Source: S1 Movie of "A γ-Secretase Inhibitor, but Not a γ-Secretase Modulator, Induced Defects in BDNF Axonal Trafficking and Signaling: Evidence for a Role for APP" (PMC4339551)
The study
The authors treat cultured rat embryonic cortical and hippocampal neurons with a γ-secretase inhibitor (BMS-299897), a γ-secretase modulator (sGSM41) or vehicle, and compare axonal trafficking and signalling of brain-derived neurotrophic factor (BDNF) and other neuronal features.

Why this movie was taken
It is the vehicle control (0.1% DMSO, 24 h) of the live-imaging comparison. Rat E18 hippocampal neurons, 7 days in vitro, grow in a microfluidic chamber whose 450 µm microgrooves separate cell bodies from distal axons. After 2 h starvation, BDNF tagged with quantum dots (QD655; bright spots on black) was added at 0.1 nM to the distal axon chamber for 2 h. Only this label is shown; axons are not marked. The single panel shows part of the microgroove area. Right is retrograde, towards the cell body; left is anterograde. 100x oil objective, 1 frame per second for 2 min; printed clock 0 to 119 sec; some frames may be repeats. Scale bar 5 µm.

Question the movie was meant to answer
Do QD-BDNF signals in axons of vehicle-treated neurons move, and if so in which direction, how fast and how steadily?

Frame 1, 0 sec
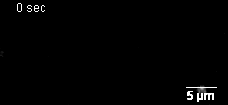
Distal hippocampal axons take up BDNF from their own chamber and carry it toward cell bodies on the far side of the microgrooves. From other work, BDNF binds TrkB (and p75NTR) at the axon surface, and the ligand-receptor complex is endocytosed into signalling endosomes. Because axonal microtubules point their plus ends outward, dynein hauls these endosomes to the soma, where TrkB signalling supports survival and gene expression; kinesins pull the opposite way, and pauses or reversals can reflect motor competition or obstacles. Here BDNF entered only at the distal side, so labelled BDNF inside a groove axon has most likely been internalised and transported there. These vehicle-treated neurons set the baseline for asking whether altering γ-secretase, which cleaves many membrane proteins including p75NTR fragments, changes that traffic.

At 0 sec the axons hold very little visible cargo: one diffuse QD-BDNF signal lies toward the cell-body end of the field, partly hidden by the scale bar, and a much fainter one sits at the distal edge. Such sparseness fits the 0.1 nM dose. The brighter signal is probably an endosome that has already travelled up the axon, but QD-BDNF stuck to the membrane or groove would look alike, and one frame cannot show whether it moves.

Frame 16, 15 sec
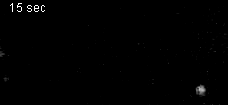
The BDNF cargo near the cell-body end is parked: it shifts by no more than a fraction of a micron in 15 s. Axonal endosomes under steady dynein pull typically travel around 1 µm/s, which would have carried it out of view by now. The scale bar no longer hides it, and the signal persists in every frame examined despite fluctuating brightness. Because single quantum dots blink fully off, it probably contains several QD-BDNFs, as in a multi-ligand endosome or a cluster. Its blurred width should not be read as organelle size. It may be a paused endosome, with motors detached, opposed or blocked, or QD-BDNF stuck to a surface; only later movement would separate these.

The faint signal at the distal edge also stays put. At 15 s a second weak signal appears just inside that edge, absent at 12 s. It could be an endosome arriving from the distal axon, but one sighting cannot exclude blinking or noise.

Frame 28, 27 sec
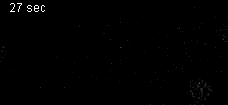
A distal axon is carrying BDNF toward its cell body. The weak signal just inside the distal edge, which I treated as possible noise at 15 s, now looks like real cargo. It barely moves until 17 s, then advances retrogradely in every view through 25 s along a nearly straight path, covering about a tenth of the field with no reversal and somewhat faster toward the end. Diffusion would wander, so this directed run suggests an endosome pulled along microtubules, probably by dynein. The slow start could be motors engaging or a brief pause ending. Its faintness suggests few QD-BDNFs, and by 27 s I can no longer follow it.

The BDNF cargo near the cell-body end remains parked, so moving and stationary cargo coexist. From 21 s it spreads and fades in place, and by 27 s it is nearly gone; this broadening is probably focus drift, so it should not be read as BDNF release, degradation or departure. The same drift may hide the moving cargo.

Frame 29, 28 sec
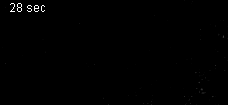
The axons show no new BDNF transport that can be read in this second. The parked BDNF cargo near the cell-body end dwindles to a few specks in the same place, and the faint signal at the distal edge drops out as well. Axons at opposite ends of the field would be unlikely to lose cargo in the same second, because endosomes move, release or degrade BDNF independently. The parked signal had already spread in place, which points to focus drift. The background specks also thin out in this second, so a change in image brightness probably adds to the loss.

The retrograde cargo last followed at 25 s is still not visible, so its run cannot be called finished, paused or reversed. At the speed it had, it should still lie within the field, probably still inside its axon. Weak specks at the cell-body edge are too close to background to count as another endosome.

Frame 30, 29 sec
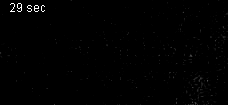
The BDNF cargo near the cell-body end has probably not left its parking place. At 29 sec a broad, weak, grainy patch surrounds the site where only a few specks remained at 28 sec. BDNF released inside an axon would spread along that narrow process, whereas this patch is about as wide across the axon direction as along it, so it fits one defocused source better than dispersal.

Faint specks also rise across the whole field within this second. Axons could not deliver so many endosomes at once, since transport at around 1 µm/s would move each only about a micron, so this is background noise or a focus change rather than new BDNF uptake. A slightly more compact speck lies beside the parked cargo, but a single sighting cannot make it an endosome. The retrograde cargo followed to 25 s cannot be picked out, so its speed and fate remain open.

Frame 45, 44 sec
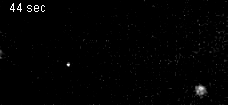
The axon is moving its BDNF cargo toward the cell body in bursts rather than at constant speed. A compact signal visible from 32 s lies where the endosome lost after 25 s would be at its earlier pace, so it is probably the same cargo. It creeps until 34 s, makes its longest step by 36 s at about 0.8 µm/s, and then stalls to 40 s, with a backward shift too small to call a reversal. It resumes more slowly through 44 s. The net gain is just under a tenth of the field. This pattern fits dynein-driven runs interrupted by detachment, opposing kinesin or an obstacle; BDNF alone cannot say which.

The moving cargo almost vanishes at 35 s and stays dim to 39 s while the parked signal stays bright, so blinking of a few quantum dots is likelier than BDNF loss.

The parked BDNF near the cell-body end and the distal-edge signal return in place, confirming that their disappearance was not departure and strengthening the focus-drift reading. The parked signal stays broad while the mover is sharp, so it may sit at another depth, perhaps stuck outside this axon.

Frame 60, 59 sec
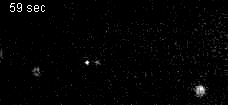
Traffic toward the cell body is picking up, and a fast cargo probably passes the sharply focused endosome while that one is paused. The sharp endosome runs steadily at about 0.3 µm/s to about 52 s, pauses until 57 s, then advances again, probably as dynein disengages or is opposed and then pulls again. It gains almost a tenth of the field without a clear reversal.

Two fainter BDNF signals enter from the distal side along a path slightly to one side, perhaps another axon. The first, seen from 46 to 52 s, moves at about 1 µm/s, roughly three times as fast as the sharp endosome's own run. The second, seen from 47 s, starts at about that endosome's pace and roughly doubles its speed after 54 s. Motor number, track or local crowding could explain the spread.

A weak signal lies just ahead of the sharp endosome from 57 to 59 s, where the fast cargo would be had it kept its pace, and faint specks lie beside the sharp endosome at 55 and 56 s. The fast cargo has therefore probably overtaken it, on a separate track or neighbouring axon, and then slowed.

The BDNF near the cell-body end stays parked. Because the newcomers are blurred yet mobile, its breadth alone is weak evidence for sticking outside an axon.

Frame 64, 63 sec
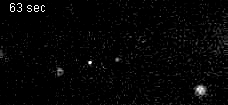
Retrograde BDNF transport is now clearly under way in at least three cargoes, each at its own pace. The weak signal ahead of the sharp endosome, probably the fast cargo that passed it, advances every second and gains almost a tenth of the field by 63 s, at about 0.8 µm/s. Its sharper outline at 63 s probably means its path is rising or dipping into focus.

The blurred follower gains slightly more and roughly doubles its step between the first and last seconds, as if its motors were engaging more fully or opposition were easing. The sharp endosome creeps forward until about 61 s, then stalls, covering only about one-seventh of the distance of either faster cargo. Because neighbours keep running during this stall, its cause is probably local, such as its own motors or track, rather than a general loss of motor activity or ATP. The BDNF near the cell-body end stays parked, and no cargo reverses.

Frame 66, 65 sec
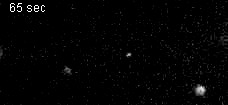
The axon keeps hauling two BDNF cargoes toward the cell body, while the sharp endosome's label goes dark where it had stalled. The lead cargo gains about a twentieth of the field, taking a longer step in the first second than in the second. The blurred follower covers roughly two-thirds of that distance. Neither reverses, which fits continued dynein-led pulling at cargo-specific speeds.

The sharp endosome is bright at 63 s and undetectable at 64 and 65 s, with no displaced spot that could be it. Focus drift should have blurred it first and affected its neighbours, which all remain visible. Quantum-dot blinking is therefore the likeliest cause, and such complete darkness suggests it carries one or very few QD-BDNFs, as reported for many neurotrophin endosomes. Its pause may or may not have ended unseen; nothing here shows BDNF release or degradation. The BDNF near the cell-body end stays bright and parked, as expected for several dots.

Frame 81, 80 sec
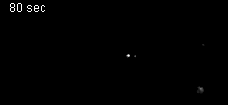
The axon keeps all three BDNF cargoes moving toward the cell body, each in bursts. The lead cargo pauses from 66 to 68 s, then surges, reaching about 1.5 µm/s from 70 to 73 s, and gains about a third of the field by 80 s. That matches the speed reported for the active phases of single quantum-dot BDNF in other axons (PMC9008462). The BDNF near the cell-body end stays parked.

The stalled endosome lights up again at 66 s, barely ahead of where it went dark, so it was still nearly stalled; this supports quantum-dot blinking over BDNF loss. The follower sharpens as it catches up by 70 s, and both then advance about a sixth of the field. The follower itself hesitates at 70-71 s and again at 75-77 s while its partner runs on, so their spacing swings between less than 1 µm and about 2 µm. They are probably separate organelles with their own motors. They lie too close to tell whether one overtakes the other.

By 80 s this pair reaches almost the spot the lead held at 65 s, so the paths, apart farther distally, converge here in a shared axon or tightly bundled axons. Parked signal and background dim together while the pair stays sharp, so image scaling explains part of the apparent fading.

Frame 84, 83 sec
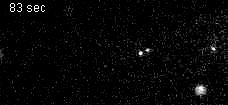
The axon keeps all three BDNF cargoes moving toward the cell body without a visible reversal, and the close pair now slightly outpaces the lead. Each member of the pair gains just over a twentieth of the field in 3 s. The trailing one takes its longest step by 81 s and then slows, while its partner advances more evenly, so their gap closes and reopens. Such independent stepping supports two endosomes with separate motors, if their order is unchanged.

The front member also shifts sideways as it advances. By 83 s the trailing one reaches almost the spot its partner held at 81 s, which still fits a shared, bending axon, but their slightly different routes leave neighbouring tracks or bundled axons possible.

The lead gains slightly less than the pair, slower than its earlier average. The BDNF near the cell-body end stays parked; its brightening with the background at 83 s probably reflects image scaling, not BDNF accumulation.

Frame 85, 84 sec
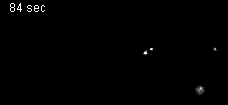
The axon keeps moving all three BDNF cargoes toward the cell body, but the lead now lags well behind the close pair. In this second the trailing member advances about a fiftieth of the field and its partner slightly less, closing their gap a little, while the lead covers only about a third of the trailing member's distance. The pair keeps running, so the lead's slowing is probably local, such as fewer engaged dyneins, brief kinesin opposition or crowding. One second cannot tell a true pause from an ordinary slow step.

The lead, the parked BDNF and the background all dim at once, and the distal-edge signal disappears, while the pair stays bright. Cargoes this far apart would not lose BDNF in step, so image scaling is the likelier cause, perhaps triggered by quantum dots in the pair brightening. The parked BDNF remains in place, and its apparent shrinkage should not be read as compaction or release.

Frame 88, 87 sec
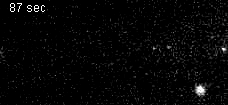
The axon appears to let one BDNF cargo overtake another on the way to the cell body. The trailing member of the pair comes almost level by 85 s, is probably in front by 86 s, and has pulled well clear by 87 s, gaining about a tenth of the field in lengthening steps that reach about 1.7 µm/s. Its partner nearly stalls after 85 s. Their sideways offsets stay smooth only if they swapped order, and the slightly brighter, broader signal is the rear one to 85 s but the front one at 86 and 87 s; otherwise the front one surged and the rear one stalled. Passing would suggest separate microtubules or neighbouring axons, with motors acting independently.

The lead resumes to 86 s, then barely advances near the cell-body edge, so its slowing at 84 s was a brief slow phase.

Both pair members dim at 87 s while the parked BDNF, lead and background noise brighten and the distal-edge signal returns. This supports image scaling set by the pair, whose own dimming could be blinking or local defocus, rather than BDNF release or new uptake.

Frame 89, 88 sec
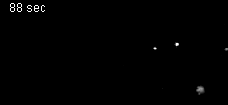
The axon drives the front BDNF cargo of the pair quickly toward the cell body while its partner almost stands still. The front endosome gains about a twenty-fifth of the field in this second, about 1.4 µm and roughly ten times its partner's step, and shifts sideways as if following a bend in its axon. The widening gap continues the long run seen by 87 s, slightly slower than its last step, and fits dynein pulling with little opposition. The partner's motors are probably detached, opposed or blocked locally. This separation does not by itself settle whether they swapped order, since a front surge with a rear stall would look similar.

The lead cargo creeps about a third as far and is now at the cell-body edge, so it is slow rather than stopped and may soon leave view.

Both pair members are bright and compact again, so their dimming at 87 s was not BDNF loss. The parked BDNF stays in place, fading together with the background and distal-edge signal, again consistent with image scaling.

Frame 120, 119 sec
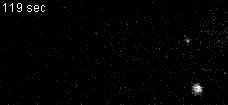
The axon clears BDNF toward the cell body, and its two fastest cargoes leave the field on the soma side. The lead is gone from the cell-body edge within a second. The front member of the pair keeps running, slower than at 88 s at about 0.8 µm/s on average, bends sideways again, reaches the edge by 98 s, lingers there to 100 s and has crossed it by 101 s.

Its partner creeps after it along nearly the same route at about 0.2 µm/s, a quarter of that pace. It fades and flickers, still visible at 97 s and again at 102 s, which fits quantum-dot blinking or slight defocus of a slow cargo, not BDNF loss. At 119 s a signal appears on the same route where this cargo would be if it had kept creeping slightly more slowly, so it is probably the same endosome, although it went unseen for most of the gap.

The parked BDNF stays in place for two minutes. Its half-micron shift comes within the last second and the distal-edge signal drops out of view then too, so stage movement is likelier than transport. Its brightening with the background after the pair is lost again fits image scaling.

Overall, these control axons carry BDNF in uneven retrograde runs and pauses without a clear reversal, alongside stationary label.

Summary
Distal hippocampal axons take up BDNF and carry it toward the cell body. From other work, dynein hauls the BDNF-TrkB endosomes along microtubules, and blocking dynein stops quantum-dot BDNF from leaving the axon compartment (PMC9008462); motors and membranes are unlabelled here. Traffic began sparsely, with one faint cargo running retrogradely at 17-25 s, probably the sharp endosome followed again from 32 s. Two more cargoes entered from about 46 s. The faster one probably passed the sharp endosome during its pause at 52-57 s and became the lead. The sharp endosome stalled again at 61-63 s while its neighbours kept running, so its pause was probably local; its label vanished at 64-65 s and returned at 66 s, most likely quantum-dot blinking. The blurred follower caught up by 70 s, and the two travelled close together until one surged ahead at 85-88 s while the other nearly stopped. The lead left the field just after 88 s and the front member by 101 s, presumably onward to the soma. The slow partner crept on, seen to 102 s and probably again at 119 s. One bright BDNF signal near the cell-body end stayed essentially parked for two minutes.

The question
Yes: at least three BDNF cargoes moved, all retrogradely, with no clear reversal. Using the scale bar, between 63 and 84 s the lead averaged about 0.75 µm/s, and the other two about 0.5 and 0.7 µm/s, slightly uncertain because they may have swapped order. Movement was unsteady: the sharp endosome crept at roughly 0.1 µm/s from 59 to 63 s, the lead reached about 1.5 µm/s at 70-73 s, and the front member about 1.7 µm/s at 86-87 s and 1.4 µm/s at 87-88 s. In sensory axons, quantum-dot BDNF averaged about 1 µm/s overall and 1.5 µm/s between pauses, and rarely reversed (PMC9008462), so these values are in a familiar range. Direction is answered clearly. Speed and steadiness are answered partly, because cargoes are few, tracks break and axons are unmarked. One control movie cannot show a γ-secretase effect.

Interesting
1. BDNF cargoes probably overtook one another twice: the fast cargo passed the paused sharp endosome at about 55-56 s, on a path about 0.7 µm to one side, and the follower passed its partner at 85-87 s. That would suggest separate microtubules or neighbouring axons, with motors acting independently. Confidence is moderate: the fast cargo is almost invisible as it passes, and at 85-87 s a front surge with a rear stall looks similar, although sideways position, width and brightness all favour a swap. Two-colour QD-BDNF, an axon fill and faster imaging would test it.

2. The parked BDNF remained while other cargoes passed through the field. It could be a multi-ligand endosome held in the axon, or label stuck to a surface. Stationary label also appears in the inhibitor- and modulator-treated movies, so it is not special to vehicle. I am sure it is essentially stationary, but not that it is internalised. Quenching extracellular dots, marking axons, TrkB and late endosomes, and a QD-only control would separate these.

3. The sharp endosome went fully dark at 64-65 s and reappeared at 66 s almost in place, suggesting that one or very few labelled BDNFs can travel in a moving endosome. Other work found mostly single blinking BDNF dots in axons (PMC9008462), but NGF carried 2-8 dimers per vesicle with smaller dyes, so bulky dots may limit loading (PMC4735336). Confidence is moderate, since brief defocus or image scaling could contribute. Unscaled intensity traces, and mixing two dot colours to count co-travelling labels, would test it.

